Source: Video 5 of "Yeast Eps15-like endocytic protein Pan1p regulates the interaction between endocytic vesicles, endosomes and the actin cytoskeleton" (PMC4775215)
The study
The authors use live fluorescence imaging of budding yeast (Saccharomyces cerevisiae) to ask what phosphorylation of Pan1p, an endocytic coat protein that can bind actin filaments, does during endocytosis. Pan1p is normally phosphorylated by the kinases Ark1p and Prk1p. In the pan1-18TA mutant all 18 target threonines are mutated to prevent this phosphorylation.

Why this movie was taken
It is part of the examination of endocytic vesicles and endosomes in pan1-18TA cells. Left panel: Hse1-3GFP, an ESCRT-0 protein used as a marker of early to late endosomes (green in merge). Centre panel: Pan1-18TA-mCherry, the mutant protein itself, used to label endocytic vesicles (red in merge). Right panel: merge; overlap looks yellow to orange. White arrowheads were added by the authors. Cells were grown at 25 °C in YPD and imaged on a wide-field microscope. Frames are 1 s apart; the printed clock runs from 00:00 to 00:39. No scale bar is shown.

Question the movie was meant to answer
Where are the Hse1 and Pan1-18TA signals relative to each other in these mutant cells, and how does each behave over time?

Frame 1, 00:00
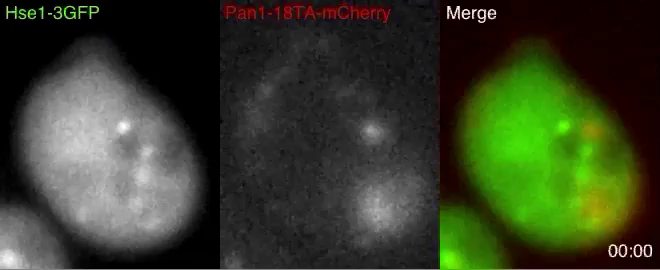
This budding yeast cell carries two stations of its uptake route, endosomes and endocytic vesicles, and they appear largely separate at the start. In normal yeast, Pan1p joins the coat at small cortical sites and helps drive Arp2/3-based actin assembly, which pulls the membrane inward. After the vesicle pinches off, Ark1p and Prk1p phosphorylate Pan1p and other coat proteins, so the coat and its actin come apart and the vesicle can fuse with endosomes. There, Hse1 works with Vps27 as ESCRT-0 to sort ubiquitinated cargo. The 18TA mutant asks what happens when Pan1p cannot be switched off this way. In other work, such cells form clumps of actin that hold endocytic vesicles and endosomes (PMC8628263).

Hse1 fills the cytosol diffusely and concentrates on several endosomes: one bright spot beside a darker, rounded region, probably a vacuole, and a loose row of fainter ones. Most of the visible Pan1-18TA gathers in one compact spot and one larger, hazy mass, with only faint patches left along the cortex. The mass is probably such a clump of coat-bearing vesicles, though the haze may be partly defocus. In the merge, the compact spot lies beside the bright Hse1 endosomes rather than on them. One frame cannot tell whether these compartments are tethered, about to meet or just neighbours.

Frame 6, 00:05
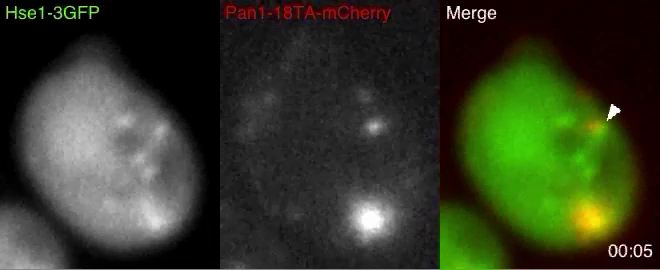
An Hse1 endosome becomes clear beside the Pan1-18TA vesicle at the site the authors mark. The compact Pan1-18TA spot barely changes place. A faint, blurred Hse1 signal already lies at its edge in some frames from 00:01 to 00:03, and by 00:04 to 00:05 it is a distinct spot, offset but partly overlapping. The endosome may therefore have been close by and come into focus, rather than arriving just now. Hse1 spots elsewhere around the probable vacuole shift and fade within seconds, so endosomes are mobile here and arrival remains possible. The contact could be docking or chance proximity; fusion is not shown.

The large Pan1-18TA mass tightens from haze into an intense body, mostly after 00:03, and Hse1 strengthens in the same place. A shrinking halo around a rising peak suggests that the mass moved into focus, rather than recruiting much new Pan1p, so the earlier haze was largely defocus. The overlap suggests that unphosphorylated Pan1p persists on a cluster containing or touching endosomes, although a wide-field image cannot separate the two.

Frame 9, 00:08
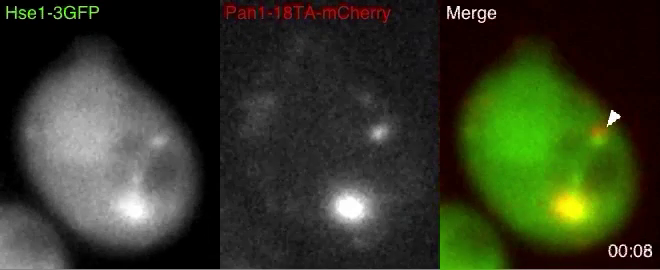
The large Pan1-18TA body and its Hse1 signal are moving inward together, which makes physical attachment more likely than chance overlap along the line of sight. Pan1-18TA shifts first at 00:06 and Hse1 follows by 00:07, after which both slow. That brief lead could mean the coat mass tows a linked endosome, or just that the two channels were exposed one after the other. Persistent actin on the unphosphorylated coat could supply the force, but actin is not labelled here.

Hse1 brightens in this body through 00:08 while Pan1-18TA does not clearly keep rising, so refocusing alone explains the gain less well. The nearby Hse1 spots fade or become a short strand leading to the body, so endosomes are probably gathering there, though some may have left focus.

At the marked site, the small Pan1-18TA vesicle dips inward and returns, with its Hse1 partner staying adjacent but offset. This favours docking over a passing encounter, without showing fusion.

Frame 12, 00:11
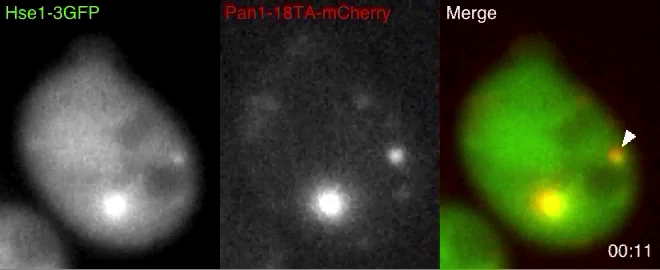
The small Pan1-18TA vesicle and its Hse1 endosome are travelling as a pair, the strongest sign so far of a physical link between them. Most of the shift comes between 00:08 and 00:09, when both move outward toward the cortex, and they then slow. Their small offset fluctuates but they never separate. This supports docking, and Pan1-18TA clearly persists on the vesicle at this contact. Fusion remains unproven.

A second, fainter Hse1 endosome appears beyond the vacuole from this pair at 00:10, and by 00:11 a weak Pan1-18TA patch lies close to it, so a second vesicle may be in contact with an endosome near the same cortex.

The large body also keeps both signals as it moves farther from the probable vacuole. Hse1 trails again, so sequential exposure of the channels probably explains at least part of the lag. At 00:09 Hse1 blurs and dims while the Pan1-18TA core shrinks, and both recover by 00:10. That is probably movement through focus, so the earlier Hse1 gain need not mean endosome recruitment. Separate Hse1 spots also reappear beside the vacuole at 00:09 and fade by 00:11, weakening my suggestion that endosomes were gathering into the body.

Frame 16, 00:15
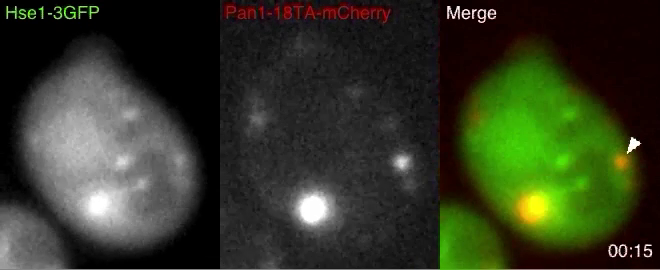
The large Pan1-18TA body and its Hse1 signal behave as one mobile unit. From 00:12 to 00:14 both blur and dim, unevenly, then sharpen together at 00:15, nearer the cortex and farther from the probable vacuole. Recovery within one second is too fast for coat disassembly and rebuilding, so the body probably moved through focus. Sharing that excursion in depth makes chance overlap less likely and supports a stable attachment, though Hse1 still sits slightly behind.

At the marked site, the small vesicle keeps its Pan1-18TA while its Hse1 partner weakens somewhat after 00:13 but stays adjacent, perhaps leaving focus. The second, fainter pair draws close to it: at 00:12 and 00:13 the weak Pan1-18TA patch and an Hse1 spot coincide and shift toward the marked vesicle together. The patch stays beside the vesicle to 00:15 while its Hse1 fades. This could be an early step in clustering of vesicles that already carry endosomes, or two neighbours passing.

Meanwhile, separate Hse1 endosomes appear beside the vacuole, three by 00:15, with no matching Pan1-18TA. The mutant coat therefore does not label every endosome; it persists on vesicles that contact only some. Their reappearance argues further against the endosomes having been absorbed into the body.

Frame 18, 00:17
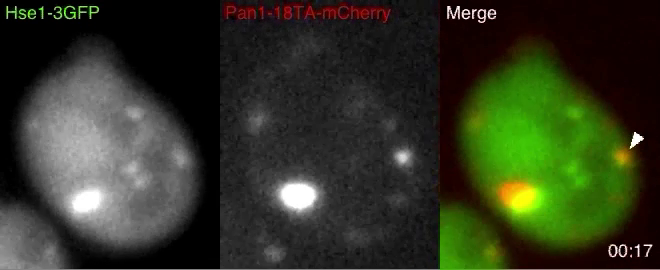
The large body is still moving toward the cortex as a linked unit carrying both markers, and its Pan1-18TA speeds up between 00:16 and 00:17. Hse1 catches up to overlap it closely at 00:16; then Pan1-18TA leads again on the cortical side as both signals elongate. This changing offset fits sequential exposure of a moving object, with movement blur contributing to the stretch. A cluster of coated vesicles and endosomes turning or deforming under pull could look similar, so the stretch does not establish actin-driven force or division of the body.

At the marked site, the Hse1 endosome stays beside the steady Pan1-18TA vesicle, little changed in strength, which favours a lasting contact but still does not show fusion. The fainter Pan1-18TA patch beside it weakens, with only a faint, more distant signal left, so the suggested early clustering now looks doubtful. On the opposite cortex a Pan1-18TA patch, diffuse until about 00:14, is now compact, and by 00:17 a faint Hse1 spot lies at its edge, a possible new contact. The vacuole-side endosomes remain without clear Pan1-18TA.

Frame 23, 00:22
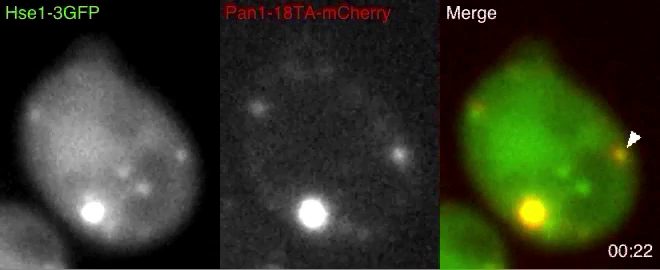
The large body holds its Pan1-18TA and Hse1 together through a sharp reversal, the best evidence yet that they ride on one mobile unit. Pan1-18TA moves toward the nearby cortex at 00:18, then turns back inward by 00:19 and drifts toward the end of the cell opposite the bud-like tip. Its offset from Hse1 flips at the reversal, and the two coincide at 00:22 as the body becomes round. That fits sequential exposure of the channels, and the loss of elongation argues against division. The earlier cortex-directed movement was therefore one leg of a back-and-forth path. Intermittent actin pushing could cause this, but so could passive motion.

Across the cell, the Hse1 spot seen at the edge of the cortical Pan1-18TA patch since 00:17 strengthens at 00:20 and 00:21. It overlaps the patch at 00:20, lies on its bud-like-tip side at 00:21 and on its other side at 00:22, while the patch hardly moves. This endosome therefore shifts around a stationary coated site, which suggests loose contact or passing rather than the shared travel of the marked pair. The marked pair stays together; its Pan1-18TA softens slightly, which could be defocus rather than coat loss. Vacuole-side endosomes still lack clear Pan1-18TA.

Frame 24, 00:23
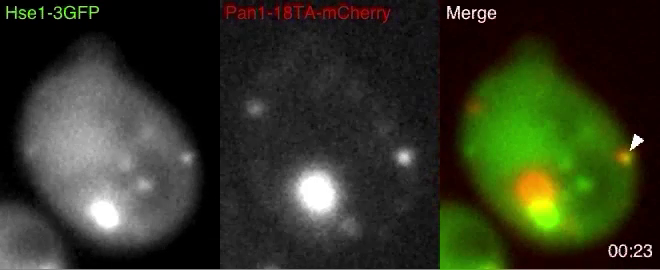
The large body's Pan1-18TA and Hse1 show their widest separation in the image so far, just one second after coinciding, but this is probably one fast movement caught at two moments. Pan1-18TA jumps inward, away from the cortex, while Hse1 shifts much less, along the cell end toward the vacuole side, leaving only a narrow overlap. Hse1 still lies largely over the place that Pan1-18TA occupied at 00:22 and remains sharp, whereas Pan1-18TA has moved and gained a broad halo. That is what would be seen if Hse1 was exposed first and the body then moved sideways and in depth. A real rearrangement, with the coat mass swinging around or pulling away from a tethered endosome, is less likely but not excluded. Whether they rejoin will decide between these.

At the marked site, both signals move outward together and remain overlapping. Pan1-18TA regains its strength, so its softening was probably defocus, and the docked-pair reading gains support. Across the cell, Hse1 is lost from the Pan1-18TA patch, so that contact lasted about five seconds or the endosome left focus. Vacuole-side endosomes still lack clear Pan1-18TA.

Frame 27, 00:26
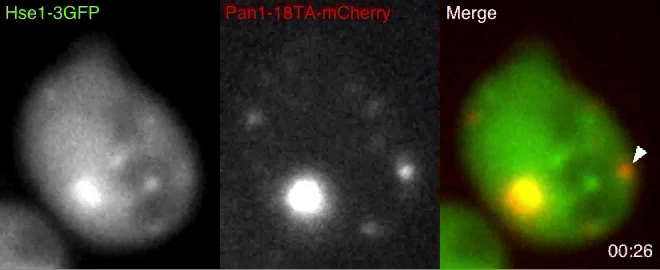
The large body rejoins: its Hse1 lies over Pan1-18TA again by 00:24, so the split at 00:23 was transient and does not mark a lasting separation. Pan1-18TA briefly leads again toward the side of the cell at 00:25, and Hse1 catches up by 00:26. This repeated lead and catch-up favours sequential exposure of one linked, moving unit over a coat mass pulling free. Hse1 blurs abruptly at 00:24, one second after Pan1-18TA broadened, and only partly sharpens by 00:26, while the Pan1-18TA halo stays wide. Both markers changing in this order suggests that the whole body moved to another depth and stayed there. The Pan1-18TA core is saturated, so any added coat would be hard to tell from this.

At the marked site, Pan1-18TA persists as the vesicle slides along the cortex, away from the bud-like tip. Its Hse1 partner weakens at 00:25 and is almost gone by 00:26. The endosome may have left focus or undocked.

A faint Pan1-18TA patch beside the large body becomes more distant, mainly from 00:24. It could be a small vesicle escaping the cluster, or simply an independent neighbour.

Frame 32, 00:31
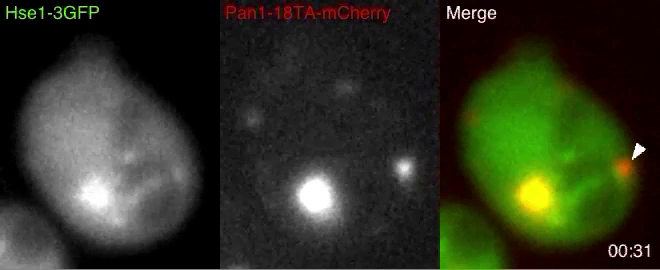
A faint Pan1-18TA patch comes back into contact with the large body, which could be how such a cluster grows, but joining is not established. The patch swings along the cell end at 00:27, where weak Hse1 accompanies it, and reaches the body's edge by 00:28. It stays there through 00:30 and is barely distinguishable from the body's glow at 00:31. It lay against the body at 00:23 too and then moved off, so it was not simply escaping, and contact alone need not lead to merging. Failure to remove the unphosphorylated coat could leave vesicles sticky, perhaps through actin, but brief docking followed by loss of focus would look similar.

At the marked site, a second faint patch touches the vesicle at 00:28 and is gone by 00:29, so it may have merged or left focus. The vesicle blurs and moves inward, then sharpens near the cortex by 00:31, keeping its Pan1-18TA; only weak Hse1 lies beside it.

The vacuole-side Hse1 spots stretch into strands without matching Pan1-18TA. They could be elongated or aligned endosomes squeezed between vacuole lobes. The large body's Hse1 blurs, then recovers by 00:30, still coupled to Pan1-18TA.

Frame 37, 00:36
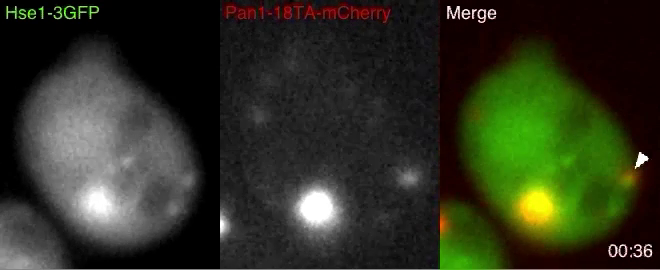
The marked vesicle again has a clear Hse1 endosome against it while its Pan1-18TA weakens. Hse1 strengthens beside it at 00:33 and forms a sharp spot by 00:34, so the near-loss at 00:26 did not end contact at this site, though this could be the same endosome returning to focus or another one. Pan1-18TA then falls from 00:34 to 00:36 to less than half its 00:33 strength and becomes diffuse, while Hse1 stays visible at the same place. That could be slow coat loss after docking. However, the vesicle has dimmed for a few seconds and recovered before, and other faint Pan1-18TA patches dim too, so defocus or bleaching is also plausible. Fusion is still not shown.

The large body keeps both markers as it drifts slowly toward the cell end, and its Pan1-18TA becomes round. The patch that touched it does not reappear, which fits merging without excluding loss of focus.

The vacuole-side Hse1 strands give way to separate spots by 00:36, still without clear Pan1-18TA, so they were probably shifting endosomes rather than one lasting structure. A bright Pan1-18TA body also enters view in the neighbouring cell by 00:33, suggesting such masses are not unique to this cell.

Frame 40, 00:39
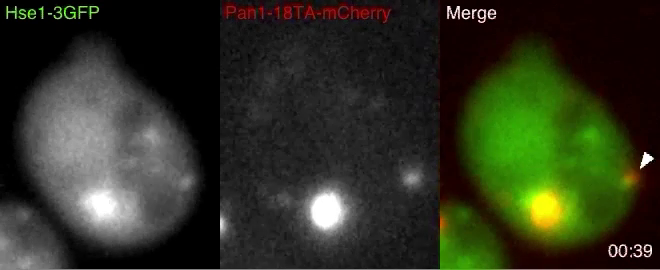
The marked vesicle still carries mutant coat at the end, but less than before. Pan1-18TA sharpens and partly recovers at 00:37 and stays compact to 00:39, at roughly half its 00:33 strength. The partial recovery shows that defocus caused some of the dip at 00:36; the remaining deficit could be defocus, bleaching or some coat loss. Hse1 remains beside it, overlapping but slightly offset. Vesicle and endosome are therefore probably docked, without visible fusion or complete coat removal.

The large body drifts slowly along the cell end, away from the neighbouring cell, with both markers still together. Hse1 spreads into a broader shoulder by 00:39, perhaps an endosome alongside or partial defocus. A faint Pan1-18TA patch appears near the body at 00:39, which could be another vesicle. The cortical patch on the opposite side fades and cannot be distinguished by 00:38, so mutant coat does not stay visible everywhere.

Vacuole-side Hse1 endosomes keep shifting without clear Pan1-18TA. Overall, the movie shows persistent mutant coat on structures that move with or contact some endosomes. That fits a need for Pan1p phosphorylation to release the coat, but wild-type cells and labelled actin would be needed to test it.

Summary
In normal yeast, Pan1p helps assemble the endocytic coat and its actin; Ark1p and Prk1p then phosphorylate Pan1p so the coat comes off before the vesicle meets endosomes. In this mutant cell, Pan1-18TA stays on two main structures throughout, with fainter patches along the cortex. A large body, brought into focus by about 00:05, carries strong Hse1 and moves with it: toward the cortex until 00:18, back inward by 00:19, then slowly along the cell end. A one-second separation at 00:23 resolves by 00:24 and is mostly explained by Hse1 being exposed before Pan1-18TA. The body is probably the clump of actin, coated vesicles and endosomes known from pan1-18TA cells (PMC8628263). A smaller Pan1-18TA vesicle has at most blurred Hse1 beside it at first; a distinct Hse1 endosome is there by 00:04 to 00:05 and travels with it. Hse1 there is weak from about 00:26 to 00:32 and clear again by 00:34. Pan1-18TA remains to 00:39, at roughly half its 00:33 strength. Two fainter contacts are shorter: a second pair beside the marked vesicle (00:11 to 00:13) and an endosome moving past a cortical patch on the opposite side (00:17 to 00:22). Other Hse1 endosomes beside the probable vacuole shift and fade without clear Pan1-18TA. Much of the brief fading of both markers fits movement through focus.

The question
The movie answers the question partly. Pan1-18TA and Hse1 overlap strongly in the large body (00:11, 00:22, 00:39) and move together, which argues for physical association. At the marked site they are adjacent or partly overlapping for most of the movie (00:11, 00:22, 00:39), with Hse1 almost absent at 00:26; whether they met at 00:04 or the endosome only came into focus is not settled. Hse1 endosomes beside the vacuole lack clear Pan1-18TA (00:22, 00:26), so the association is selective. Pan1-18TA persists through contact, but wide-field imaging, probable sequential exposure and focus changes cannot distinguish docking from close proximity or fusion. With no wild-type cell here, persistence cannot be attributed to lost phosphorylation from this movie alone. In another movie of the study, cells with the kinase Prk1p active show many small Pan1p patches, and a large Pan1p body is seen 10 minutes after it is inhibited, which supports that link.

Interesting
1. The large body moves back and forth (00:17 to 00:19). Actin polymerising on the retained coat could push it, or it could be jostled passively. The motion is clear, its cause a guess. In another pan1-18TA cell of this study the large body is rich in the actin marker Abp140, so actin is probably present here too. Imaging Abp140 with this motion, before and after latrunculin A, would test whether it drives it.

2. Only some Hse1 endosomes carry Pan1-18TA. Coated vesicles may engage a particular endosome stage, or the vacuole-side endosomes may simply lie out of their reach. I am moderately sure of the difference, as faint Pan1-18TA could be missed. Early and late endosome markers, with FM4-64 on the vacuole, in fast three-dimensional imaging would test this.

3. The marked vesicle has an offset Hse1 endosome beside it both early and late, with several seconds of weak Hse1 between, and it may not be the same endosome. A retained coat could allow tethering while blocking fusion. Prolonged proximity is likely, blocked fusion speculative, and part of the offset comes from sequential exposure. Simultaneous two-colour imaging of labelled cargo transfer, compared with wild type, and correlative electron microscopy would test this.

